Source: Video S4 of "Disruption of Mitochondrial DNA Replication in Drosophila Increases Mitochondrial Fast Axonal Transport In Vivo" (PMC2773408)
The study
The authors use Drosophila larvae with mutations in the catalytic (tam) or accessory subunit of DNA polymerase gamma, the enzyme that copies mitochondrial DNA, and examine mitochondria and axonal transport in nerves and muscles.

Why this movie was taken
It films a second cargo, synaptic vesicle precursors, in the catalytic-subunit mutant (tam3/tam9); Video S3 is the control counterpart. Synaptobrevin tagged with GFP (UAS-n-sybGFP) is expressed with D42-Gal4, mainly in motor neurons, and labels synaptic vesicle precursors. An intact, chloroform-anaesthetised crawling third-instar larva was imaged on a swept-field confocal microscope (60x oil objective), in the most medial segmental nerves close to the ventral nerve cord. Single optical plane, one image every 2 s, about 25°C; playback is stated as 15x normal speed. Both supplied frames (first and last usable) show only a text title card, so the panel layout, display colour, scale bar and which side faces the cell bodies are not known. The file has 85 frames, including title frames; the real duration of the clip is not stated.

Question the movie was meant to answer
How do GFP-labelled synaptic vesicle precursors move along the segmental nerve, in each direction, in the tam mutant larva?

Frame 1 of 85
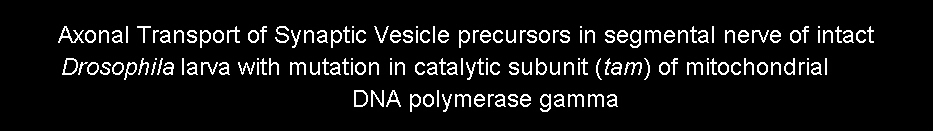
Motor neurons in the larva's ventral nerve cord make synaptic vesicle proteins in their cell bodies and ship them on precursor vesicles through the segmental nerves to muscle terminals. In fly motor axons generally, microtubules point their plus ends toward the terminal, so the kinesin-3 Unc-104 drives these precursors outward while dynein brings vesicles back. Both motors burn ATP, and a single vesicle often carries both, so it may pause or reverse. Synaptobrevin-GFP, expressed mainly in motor neurons, marks this cargo, though it can also label other membranes that carry the protein, including some returning ones.

In the tam3/tam9 larva, the polymerase that copies mitochondrial DNA is defective. Loss of that DNA would be expected to impair respiratory chain assembly and perhaps the axon's ATP supply. Vesicle precursors therefore offer a useful test: a general energy shortage or track defect should slow them too, whereas a fault confined to mitochondria should spare them. Glycolysis could also sustain their motors, so normal movement would not prove that respiration is intact.

The transport state is still unknown, because this frame is only a title card naming the cargo, nerve and mutation; no axon or vesicle is visible yet.

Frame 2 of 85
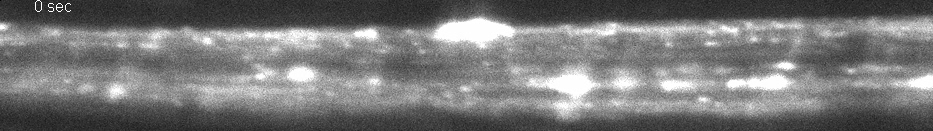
Motor axons in this tam mutant nerve are stocked with synaptobrevin-GFP cargo at the start of recording (0 s), so synthesis and at least some export from the cell bodies have occurred. The cargo lies in rows of small puncta running lengthwise, as expected for carriers confined to parallel axons. The haze between them probably combines unresolved or out-of-focus vesicles with synaptobrevin in the axonal membrane.

Several much larger accumulations, some drawn out along the nerve and one at its edge, are too big to be single precursors, which fall below the resolution limit, although saturation exaggerates their size. They are probably clusters of paused vesicles, or endosomes and degradative organelles holding synaptobrevin. Clusters alone do not show a transport jam, since healthy axons can also hold stationary cargo and the control is not shown here. With one time point, neither motion nor direction can be judged; the test is whether small puncta travel past these clusters.

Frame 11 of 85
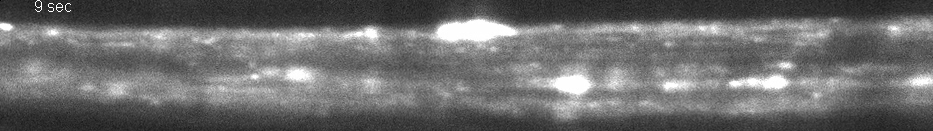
Motors carry synaptobrevin-GFP cargo both ways along this mutant nerve within the first 9 s. In the lower axon bundle one small punctum advances steadily rightward and slips past the long, stationary cluster beside it, slow at first and then roughly twice as fast. A fainter one in the lowest axons also runs rightward from about 3 s, passes beneath the brightest lower cluster and almost stops just beyond it. In the upper axons a small carrier appears well to the right of the edge cluster at 4 s and runs leftward until it is beneath that cluster at 9 s, with at least one more ahead of it. Directed paths like these fit vesicles pulled along microtubules far better than diffusion.

If microtubules share one orientation in these axons, as in fly motor axons generally, opposite runs mean that plus-end and minus-end motors, probably kinesin-3 and dynein, are both working. Which direction is outbound can't be told without knowing the cell-body side.

The large accumulations hold their places, so they are parked cargo or organelles that don't halt all traffic near them. The movers may be in neighbouring axons, however, so a cluster could still obstruct its own. At least some local ATP and usable track remain; whether traffic is normal can't be judged here.

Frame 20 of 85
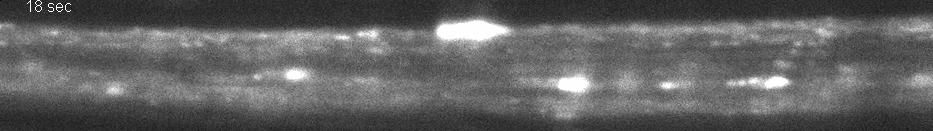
Motors keep driving small synaptobrevin carriers in both directions through the upper axons, while the large accumulations stay parked. The leftward stream beneath the edge cluster continues past it from 9 to about 13 s, at least two carriers following one another. From 11 to 16 s another carrier runs the opposite way, rightward toward the edge cluster, by fairly even steps, so opposing traffic crosses this part of the nerve. At about 15 s a further carrier starts leftward along the nerve's margin from beside the edge cluster and is still running at 18 s. Such crossing runs need separate tracks or axons, which this view cannot resolve, and many other puncta remain too crowded to link.

The rightward carrier in the lower axons slows after 9 s and fades by about 12 s, as when a motor pauses or a vesicle leaves the focal plane. The small punctum above the far end of the long cluster is a different, stationary body that was there from the start.

One blurred patch near the brightest lower cluster creeps slightly rightward after about 15 s, perhaps a slow, out-of-focus group. No large cluster travels. Transport in this stretch is active in both directions, though normal flux is not established.

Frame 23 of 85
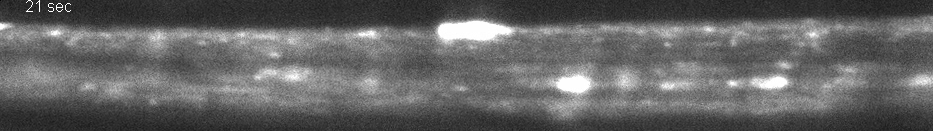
A motor continues to haul the carrier that set off beside the edge cluster at about 15 s. From 18 to 21 s this punctum near the nerve's margin shifts left by similar steps each second, dimming by the last. Just beneath it and farther left, a fainter one appears to make a faster run the same way. Such sustained directional movement points to microtubule motors rather than diffusion. It adds to the two-way traffic seen since the start, so kinesin-3 and dynein are probably both working, though their directions can't be assigned without knowing the cell-body side.

Two parked clusters on the left fade and blur in place while those farther right stay sharp. That local pattern suggests the nerve tilting out of focus rather than cargo dispersing, and focus could also explain the small punctum newly visible above one of them. The mutation therefore leaves some transport working in both directions; whether the flux is normal remains unknown.

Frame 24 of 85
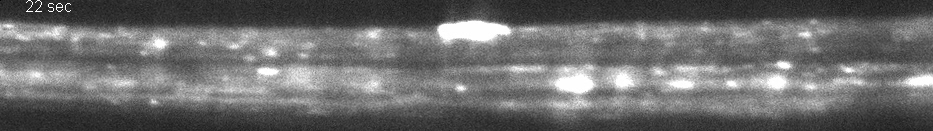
The plane of focus through the nerve most likely shifted during this second, from a slight body movement of the living larva or from refocusing, so it now cuts through a different set of axons. Synaptobrevin cargo sharpens along much of the nerve at once, in both upper and lower axons. Motors could not deliver or assemble so much cargo in one second, and several of the sharper clusters sit where there was already a blurred patch, including the one beside the brightest lower cluster.

That patch therefore looks like a discrete, out-of-focus accumulation, which supports part of the earlier reading; its slight creep may have been nerve movement rather than transport. The mutant axons hold more parked cargo than any single plane shows, so cluster counts depend on focus. Puncta cannot be linked safely across this step, so it adds no evidence about vesicle speed or direction. The large accumulation at the nerve's edge stays put.

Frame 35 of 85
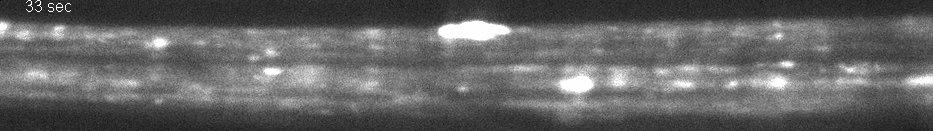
Motors haul several small synaptobrevin carriers leftward over these 11 s, while almost all the large accumulations in the mutant axons stay parked. In the upper axons one punctum near the nerve's margin left of the edge cluster moves left from 22 to 28 s, slowly at first and then two to three times faster, as if its motors met less resistance or more of them engaged. In the lower axons, right of the brightest lower cluster, another small carrier creeps left from about 26 s by similar, shorter steps, passing just below a parked body as if briefly attached to it and then moving clear. By 32–33 s a faint carrier left of the edge cluster makes a long leftward step in the upper axons. Different speeds in the same nerve may reflect different motor teams, cargo loads or pauses shorter than the frame interval.

The edge cluster, the brightest lower cluster and several smaller neighbours barely change position and none splits, so they stay put for much longer than a brief motor pause. They are probably tethered clusters or degradative organelles, though the label can't tell these apart.

The patch beside the brightest lower cluster softens again without moving away, which supports the focus-shift reading. Lower-axon cargo at the far left brightens by about 26 s and then fades in place, so it could be passing through the focal plane.

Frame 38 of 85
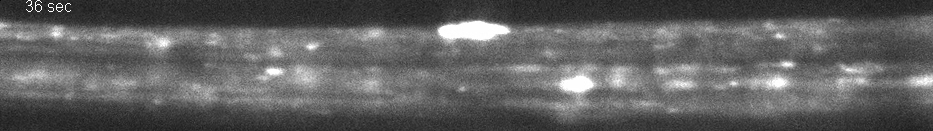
A motor hauls a single small synaptobrevin carrier leftward through the upper axons, and its speed changes sharply. Faint at 33 s between the large edge cluster and the parked puncta to its left, it brightens at 34 s, keeps taking long steps to 35 s, then covers only about two fifths as much by 36 s. Parked cargo nearby holds still or drifts very slightly the other way, so nerve movement can't explain the run. Abrupt slowing is common in motor-driven cargo; the motor may be pausing, losing engagement or meeting an opposing motor, and one slow step can't be blamed on low ATP.

In the lowest axons, right of the brightest lower cluster, a fainter carrier moves left by steady steps over the same seconds without slowing, so the change in speed belongs to the one carrier and not to the whole nerve.

Both runs strengthen the case for continuing leftward transport in the mutant, though its anterograde or retrograde identity stays open. Near the left end, bright cargo at the nerve's edge dims after 34 s; it may have left the field or the focal plane. The large accumulations remain parked.

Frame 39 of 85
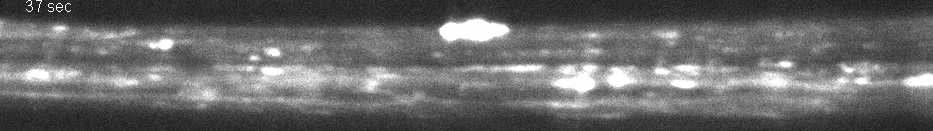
The nerve has most likely shifted in depth again between 36 and 37 s, as it seemed to do early in the movie, bringing another set of axons into focus. Synaptobrevin cargo sharpens together along most of the lower bundle, too widely and too fast for motors to have delivered it.

Several accumulations return where only haze was visible a second ago. The body beside the brightest lower cluster has now sharpened, blurred and sharpened again in the same place, so it is almost certainly a parked deposit. The far-left lower cargo also reappears, favouring the earlier idea that it left the focal plane rather than travelled away. In the upper axons to the left, two puncta emerge from faint patches already there, so they need not be new arrivals.

The leftward carrier is now only a faint punctum, very slightly left of its place at 36 s, so its slowing has probably become a near-pause, with the focus change explaining why it dims. The edge cluster stays parked. This step reveals more stationary cargo, but otherwise says little about transport rate.

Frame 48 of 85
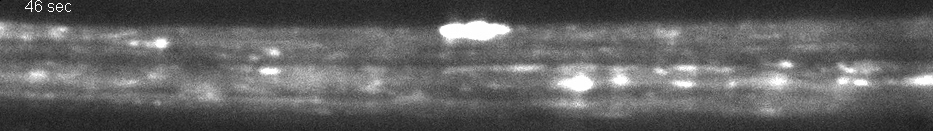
The motor that had nearly paused picks up speed again, so the upper-axon carrier followed since 33 s completes one long leftward run with a slow stretch in its middle. It lies just right of a parked punctum at 39 s and just left of it at 40 s, is well clear by 41 s, and reaches the next parked pair at 43 s, by then taking steps several times longer than during its slow phase. Such slowing and recovery fits a motor or motor team that briefly loses ground rather than one that has run out of ATP. A punctum beyond the pair at 46 s may be the same carrier, though it could be the pair's smaller member moving off. Parked cargo holds its place throughout, so a nerve shift can't explain the run.

In the lower axons, an elongated carrier or small group also moves left from 37 s, its steps shrinking until it meets another parked body at about 42 s. A faint patch beyond by 43 s suggests it passed.

Parked cargo thus doesn't stop all nearby traffic, though unresolved neighbouring axons could provide the bypass. Too few carriers are traceable to establish a directional bias. Several parked puncta dim in place, probably from focus or bleaching.

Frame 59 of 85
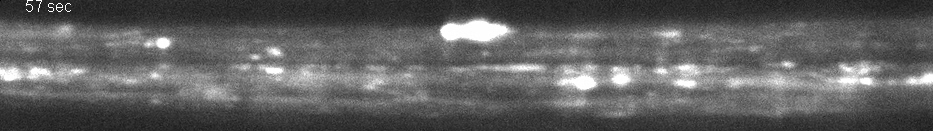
Motors in the lower axons haul an elongated synaptobrevin carrier, or a group of them, leftward toward a parked deposit at the far left. It leaves the neighbourhood of a parked punctum at 49 s, lies midway at 50–51 s and reaches the deposit's right side by 52 s, moving by long, even steps. It then slows several-fold. The deposit flares at 53 s, a bright streak extends from its left side at 55 s, and by 57 s a separate bright body sits at the edge of view while the deposit remains. That order suggests passage rather than dispersal, although overlap hides whether some of the cargo joined the deposit or all ran beside it. The slowing may mean crowding, a shared tether or the motors meeting resistance there.

In the upper axons, the parked pair still has its smaller member from 50 s onward. The punctum beyond it at 46 s was therefore more likely the passing carrier than that member leaving.

Other large accumulations stay parked. The mutant still moves some cargo leftward past stationary deposits, but whether this is outbound, or normal in amount, remains unknown.

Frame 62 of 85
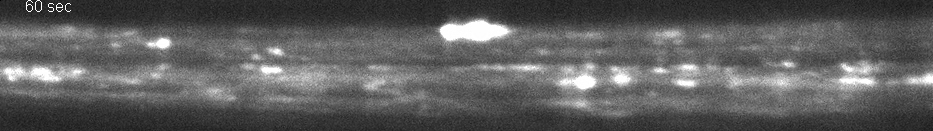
The leftward cargo in the lower axons does not simply run on out of view. Between 57 and 60 s the bright body at the far-left edge seems to divide: the part touching the edge shrinks and is gone by 60 s, probably carried out of the field, while the rest stays close to where it was. This favours a group of carriers, some still moving and some paused, over one large carrier.

The deposit beside it changes too. A small bulge on its lower side at 58 s becomes a distinct tail pointing right by 60 s. A carrier may be leaving rightward along a neighbouring track, which would mean opposite traffic beside the same deposit, but overlap and a small focus change could give the same shape, so this is tentative.

The edge cluster, the parked upper pair and the large lower bodies stay put, so the change is local and not a shift of the whole nerve. Faint upper puncta flicker without traceable runs.

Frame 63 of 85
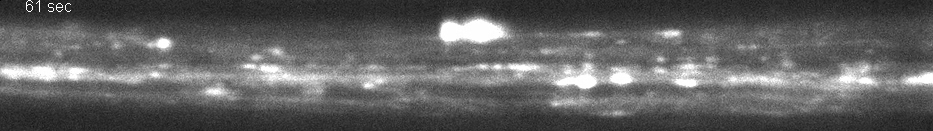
The nerve has probably shifted in depth again, as it seemed to do twice before, carrying different axons into focus rather than changing its transport. Within one second, synaptobrevin cargo sharpens along most of the lower bundle, far too broadly for motors to have delivered it. Below the edge cluster, a faint line resolves into a row of separate puncta at nearly the positions of the earlier soft patches, so they were already there, probably in one axon or a few closely packed ones.

The edge cluster shows a deeper notch between its left lobe and main body. Since the whole nerve changed focus together, this is probably two abutting accumulations seen in a new section rather than one dividing.

At the far left, the lower deposit and its tail now merge into a long band of cargo and perhaps axonal membrane, so the tentative rightward departure can't be confirmed. The brighter parked puncta hold position, and this step says nothing secure about speed or direction.

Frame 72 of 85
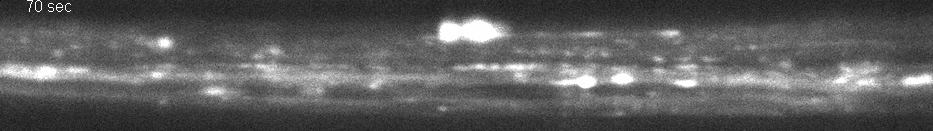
Motors carry synaptobrevin cargo both ways along the lower part of the nerve. In the lower axons at the far left, a small carrier leaves the right side of the deposit and runs rightward from 61 to about 66 s by even, long steps, passing a parked punctum that brightens as it overlaps it at 64 s. This makes the earlier tail at 60 s most likely the start of a rightward departure, and it follows leftward cargo that came past the same deposit about ten seconds before.

In the lowest visible axons another small carrier moves leftward. It creeps out from beneath the brightest lower cluster after about 62 s, lies between that cluster and the edge cluster at 67 s, and is farther left at each second to 70 s, its steps lengthening as if its motors were freeing themselves. Parked cargo elsewhere holds its place, which makes nerve movement an unlikely cause of either run.

The row of puncta below the edge cluster keeps its position, supporting a string of parked carriers rather than a moving convoy. A lower group to its left fades with little displacement while two puncta above it also dim, so focus drift or bleaching probably contributes. The direction relative to the cell bodies and the overall flux remain unknown.

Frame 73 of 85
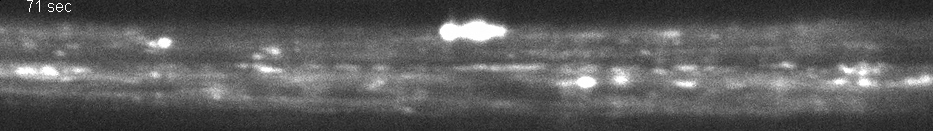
The nerve probably shifts in depth again between 70 and 71 s, moving the focal plane through its axons without changing their transport. This time synaptobrevin cargo sharpens in some places and blurs in others. Puncta resolve in the middle axons to the left and in the group near the right end, while the row below the edge cluster softens into an almost continuous line and a parked lower body dims in place. Motors would be unlikely to rearrange so many deposits in one second, so the row's fading is not evidence that its carriers left.

The edge cluster's right end now reaches into what was a dim halo, and its notch is shallower. This probably reveals another part of the same group of abutting accumulations, not newly delivered cargo.

In the lowest axons, a faint punctum lies farther left on the line followed by the recent carrier. Its step is slightly longer than the one before, which fits a carrier that was already gaining speed, so it is probably the same one still running despite the focus change.

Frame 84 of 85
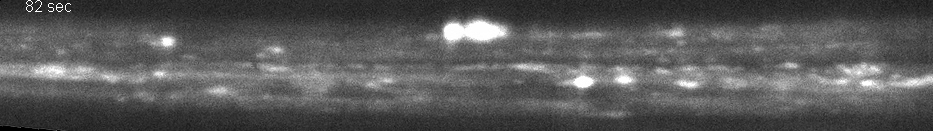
Motors bring the lowest-axon carrier on leftward through these seconds, in the longest run of the movie, while the large synaptobrevin accumulations remain parked. Running since the late 60s, it keeps taking long, even steps until 77 s, when it draws level with a parked group toward the left. Its steps then shrink to about a third or less until 80 s, and by 81 s it is moving faster again. Slowing beside parked cargo and then recovering suggests a passing obstacle or a brief motor pause rather than a failing energy supply. Another faint carrier follows behind it.

In the lower axons at the far left a carrier goes the other way. From 71 to 75 s it runs rightward from the deposit, slowing as it reaches a parked punctum, which brightens by 76 s and stays brighter for several seconds. The carrier has probably stopped at that punctum, though it could lie beside it in another axon. Deposits may thus gain cargo from traffic.

The edge cluster, the brighter upper-left punctum and the main lower bodies hold nearly the same positions, so they are stable on the timescale of the whole movie. The brightest lower cluster briefly grows a stronger leftward tail around 75–78 s that never separates. Several other deposits dim in place.

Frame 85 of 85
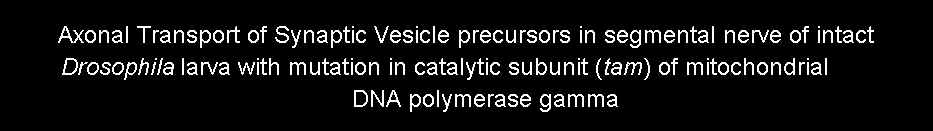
The recording ends with a return to the title card, so the axons show nothing new after 82 s, and the loss of synaptobrevin signal is not a biological change.

Across the movie, motors in this tam mutant make directed runs both ways, including leftward ones in the upper, lower and lowest axons and several rightward ones, while large accumulations stay parked. Some runs slow and then recover. ATP and usable microtubule track must therefore remain in at least some axons, whether respiration or glycolysis supplies the energy; in mammalian neurons glycolytic enzymes carried on vesicles can fuel such transport (PMC5078996). With uniformly oriented microtubules, two-way traffic implies that outward and returning motors, probably kinesin-3 and dynein, both work.

The control nerve of the companion movie also holds several large parked bodies and shows directed runs in both directions, so neither parking nor two-way traffic is in itself a mutant trait. Partial slowing or fewer runs could still go unnoticed. Deciding whether polymerase loss spares this cargo would need counts and speeds of moving vesicles from several larvae, the scale and the cell-body side. The clock advances 1 s per image in this movie and its control, although 2 s is stated, so absolute speeds are also uncertain.

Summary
Motor neurons export synaptic vesicle proteins on precursors that, in fly axons generally, kinesin-3 carries outward and dynein can return, both using ATP. In this tam mutant nerve, synaptobrevin-GFP cargo falls into two states. Small carriers make directed runs both ways. Rightward runs occur in the lower axons at 0–11, 3–9, 60–66 and 71–75 s and in the upper axons at 11–16 s. Leftward runs occur in the upper axons at 4–13, 15–21, 22–28 and 32–43 s, in the lower axons at 26–34, 37–43 and 49–57 s, and in the lowest axons at 31–36 and about 62–82 s. Some carriers slow and recover, as at 35–40 and 77–81 s, which looks like motor pausing or an obstacle rather than failing energy supply. Many pass parked deposits. Meanwhile the large accumulations, including one at the nerve's edge, stay parked from 0 to 82 s. Abrupt changes in sharpness near 22, 37, 61 and 71 s most likely reflect a shift in focal depth, so changes in visible deposits there say little about transport. ATP and usable microtubule track therefore remain in at least some axons, from respiration, glycolysis or both.

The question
The movie answers this partly. Vesicle precursors move along the mutant nerve in directed runs in both directions (rightward: frames 2–11, 13–18, 62–68, 73–78; leftward: frames 6–15, 17–23, 24–36, 34–45, 51–59, 64–84), while large accumulations stay parked (frames 2 to 84). Complete arrest is excluded, and motors of both polarities are probably active. The control movie also shows large parked bodies and runs in both directions, so no gross defect in this cargo is evident. The movie does not show which direction is anterograde, or whether flux and speed are normal: the cell-body side and scale are missing, crowded axons hide many tracks, only one nerve per genotype is shown, and the clock advances 1 s per image although 2 s is stated. More leftward than rightward runs were followed, but this may only reflect which carriers are visible. Whether polymerase loss fully spares this cargo stays open.

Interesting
1. The edge accumulation stays put throughout and looks two-lobed from 61 s. It may be abutting vesicle clusters, degradative organelles or a swollen axon. Its persistence is certain, its identity unknown. The control nerve holds large parked bodies too, so it need not be a mutant trait. Rab7 or Lamp1 co-labelling, electron microscopy and counts in several larvae would test this.

2. Carriers change speed sharply in mid-run. The one followed from 32 to 43 s nearly pauses at 36–37 s and then speeds up, and the one in the lowest axons slows beside a parked group at 77–80 s before moving on. Opposing motors, obstacles or brief detachment could explain this. The speed changes are secure, the cause is a guess. Comparing pause frequency between genotypes, with ATP imaging in the same axons, would test an energy cause.

3. A far-left deposit sees leftward cargo slow and partly pass it at 52–57 s, then rightward carriers leave it at 60–66 and 71–75 s, the second apparently stopping at a parked punctum that brightens. Deposits may exchange carriers with traffic, or neighbouring axons may overlap. The runs are fairly secure, exchange speculative. Photoactivating one deposit in a singly labelled axon would show whether its cargo leaves.

